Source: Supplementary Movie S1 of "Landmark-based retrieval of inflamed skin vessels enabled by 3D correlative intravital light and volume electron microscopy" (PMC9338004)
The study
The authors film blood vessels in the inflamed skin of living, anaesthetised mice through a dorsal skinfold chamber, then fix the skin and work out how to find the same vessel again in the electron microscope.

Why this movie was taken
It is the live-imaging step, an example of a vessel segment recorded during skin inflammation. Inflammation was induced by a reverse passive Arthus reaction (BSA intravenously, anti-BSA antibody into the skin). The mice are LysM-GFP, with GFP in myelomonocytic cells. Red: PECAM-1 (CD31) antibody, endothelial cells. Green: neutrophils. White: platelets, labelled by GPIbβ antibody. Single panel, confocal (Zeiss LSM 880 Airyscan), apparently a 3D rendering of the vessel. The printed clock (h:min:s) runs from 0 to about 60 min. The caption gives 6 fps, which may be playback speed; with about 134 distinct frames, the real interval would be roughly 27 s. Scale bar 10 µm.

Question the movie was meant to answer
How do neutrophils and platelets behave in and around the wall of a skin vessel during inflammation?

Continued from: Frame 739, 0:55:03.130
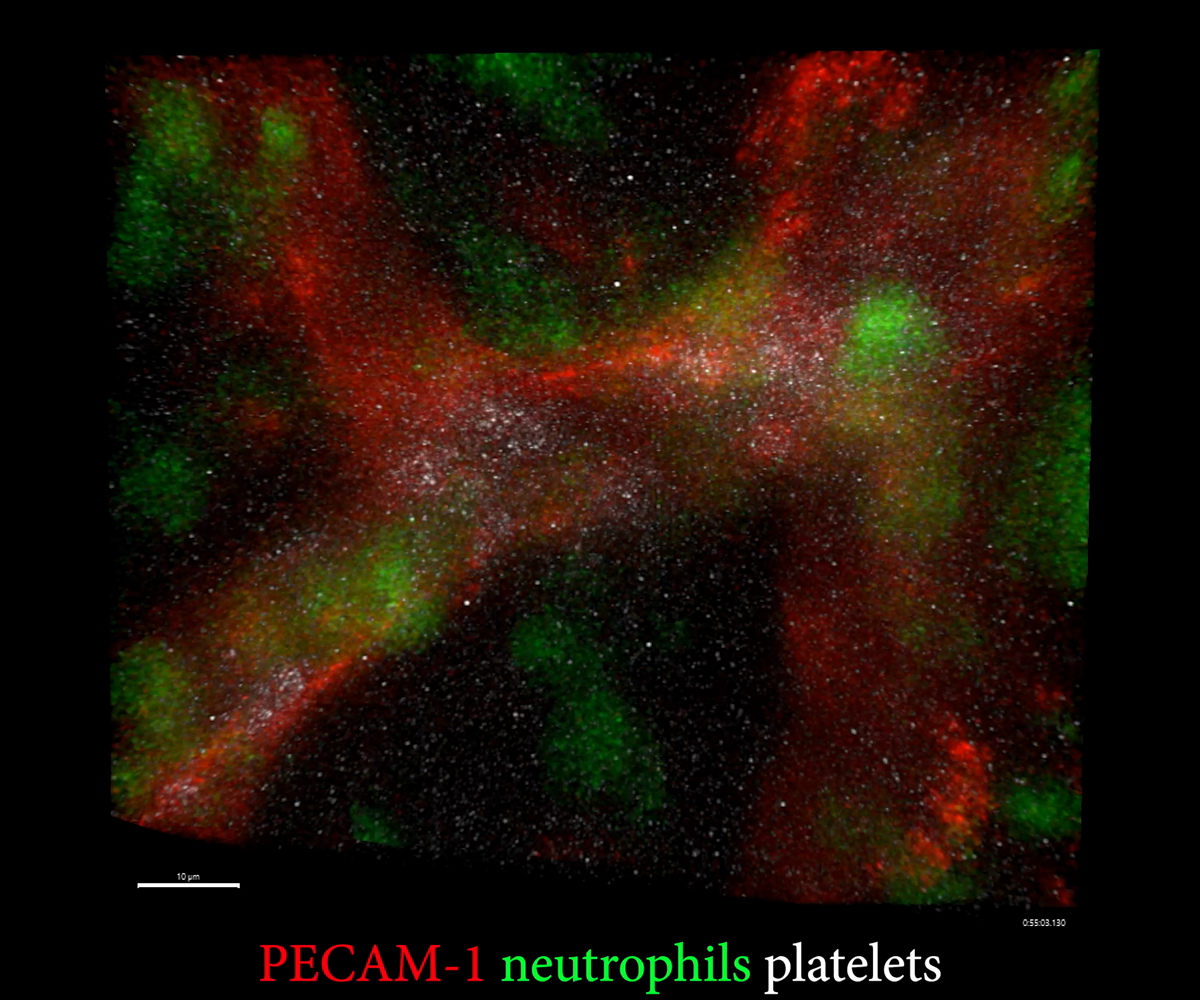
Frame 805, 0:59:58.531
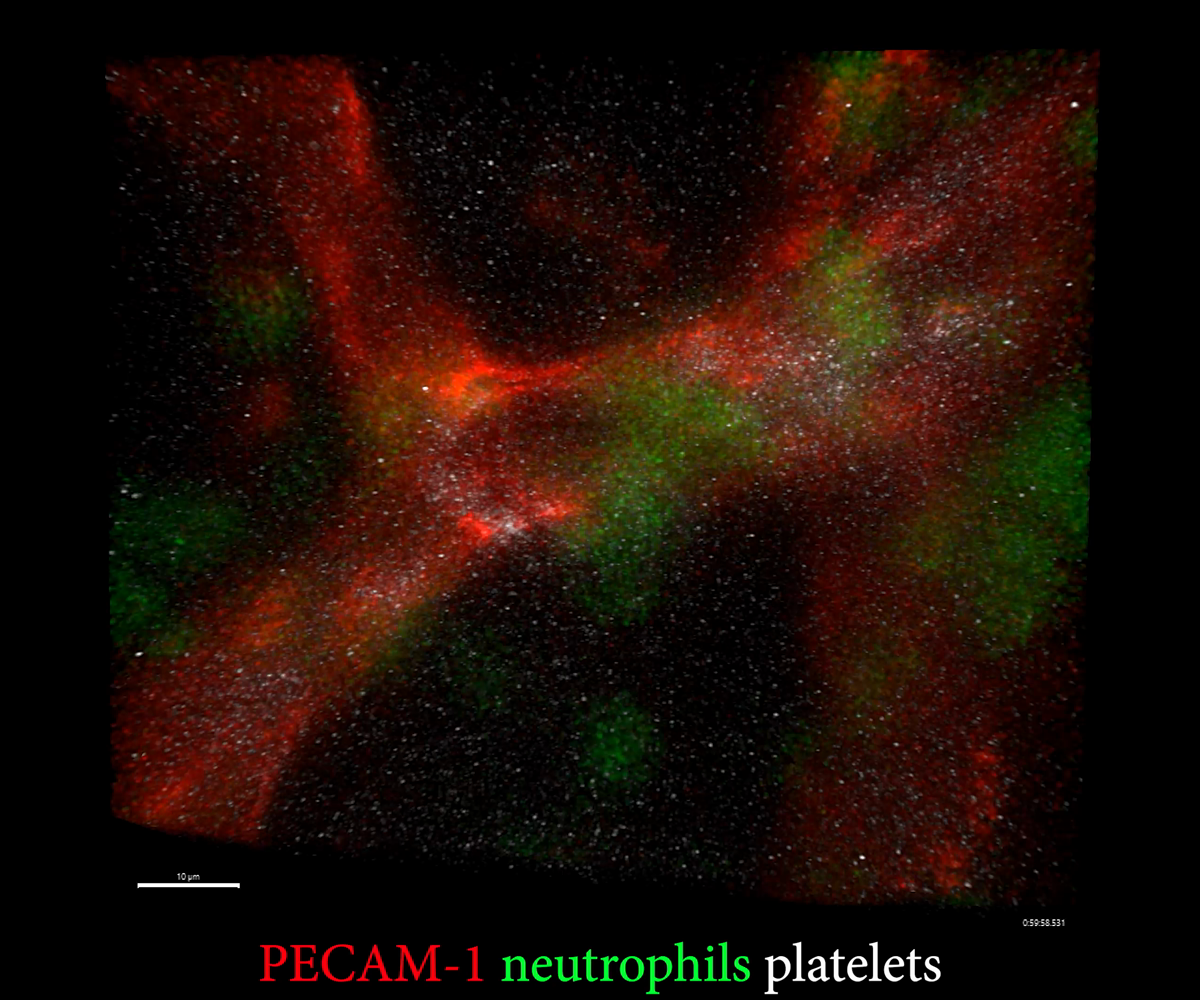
Leukocytes shift their wall activity from the lower arm of the opposite junction to the main segment's lower wall. The elongated GFP-positive body in that arm dims and shifts toward the junction by 56:37, then is lost by 57:30, so retention there was brief. Near the branch point, GFP signal builds up outside the lower wall from 57:17 and spans it by 58:11. The outside part then shrinks from about 90 µm² to under 10 µm² by 59:31, and a bright rounded body straddling the wall at 59:04 lies about 5 µm farther over the lumen by 59:31. That direction argues against exit; a tissue cell climbing over the vessel, inward return or a depth change fits better. By 59:58 a broader, dimmer GFP signal extends from the lumen into the tissue about 15 µm along the wall, either a separate crossing or two overlapping cells.

Platelets re-form a compact focus between two bright PECAM-1 stretches on the lower wall beside this signal. They may be covering a loosened junction, but a gap is unproven. Platelets elsewhere remain patchy and cover less than at 47:26, without visible occlusion after an hour.

In the tissue, GFP-positive cells appear sparser, but dimming limits this. One keeps overlapping the opposite junction's outer wall from 56:37, without a resolved crossing.

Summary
In this Arthus reaction, immune complexes probably activate the endothelium, so leukocytes arrest, crawl and cross it while platelets adhere locally. GFP-positive cells already lie at the PECAM-1-positive wall and in tissue at 0:00, so recruitment began before filming. The clearest branch-point exit occurs at about 15:20-17:07. Tissue cells also arrive from elsewhere: clusters form by 10:24, loosen after 12 min, and form and disperse again at 30:39-31:33. At the opposite junction and its lower arm, cells appear to leave at 28:25-29:18, 35:35-36:55 and 49:14-51:01, with their rears pulling free last. Other cells bulge through the wall without completing exit. Free-moving cells reach about 13-18 µm/min, typical of neutrophils; one crossing the wall moves at about 5 µm/min. Platelets gather, shift and disperse on endothelium and beside leukocytes. Their bright area is two to three times larger at 45-47 min than at 25-30 min, then falls, without visible occlusion by 59:58. Single-step jumps at 6:22, 28:25 and 43:31, when the vessel also shifts sideways, and GFP dimming after the last two, probably reflect depth or brightness changes, so cell counts do not measure recruitment.

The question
The movie answers partly. Leukocytes gather at vessel junctions, change shape at the wall and migrate through tissue; some probably transmigrate. The best evidence is 15:20-17:07, 28:25-29:18, 35:35-36:55 and 49:14-51:01; in the last, one cell's overlap with PECAM-1 falls from three quarters to none as it moves out. Platelets form small patches on endothelium and over leukocytes, seen at 23:03, 31:33 and 36:01; most are brief, but one on the main segment's wall holds its place for about 12 min. This agrees with other models, where platelets in early inflammation attach briefly to endothelium and leukocytes rather than forming thrombi (PMC4285099). Projection overlap leaves most crossings uncertain, and LysM-GFP is not neutrophil-specific. The movie shows neither whether platelets guide exit or seal openings, nor which route cells take, between or through endothelial cells.

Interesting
First, platelets can outlast or precede leukocytes at the wall. One patch keeps its place from 13:32 to 25:37, another sits at the opposite junction at 27:58 just before a leukocyte leaves that corner, and others stay after neighbouring leukocytes shift (36:28-37:22). They may mark or seal weakened junctions. I am moderately sure of the persistence, unsure of the function. In other work, platelets prevent inflammatory bleeding mainly through GPVI and CLEC-2, without a thrombus (PMC4285099), so blocking these with a tracer-leak assay, plus electron microscopy of such a site, would test it.

Second, leukocytes sometimes bulge outward, then lie along or overlap the wall again (23:03-24:43, 38:42-39:09), and at 58:11-59:31 GFP signal shifts from outside the wall toward the lumen. This could be probing or reverse migration, but cell replacement or overlap is possible; confidence is low. Sparse photoconversion of single cells, with optical sections and a lumen dye, would settle it.

Third, tissue clusters form but disperse within minutes (10:24-13:32, 30:39-31:33), suggesting competing or short-lived cues rather than a stable swarm. Confidence is moderate for the early cluster, lower for the later ones because visibility changes. Tracking in a deeper volume with LTB4-receptor blockade would test it.

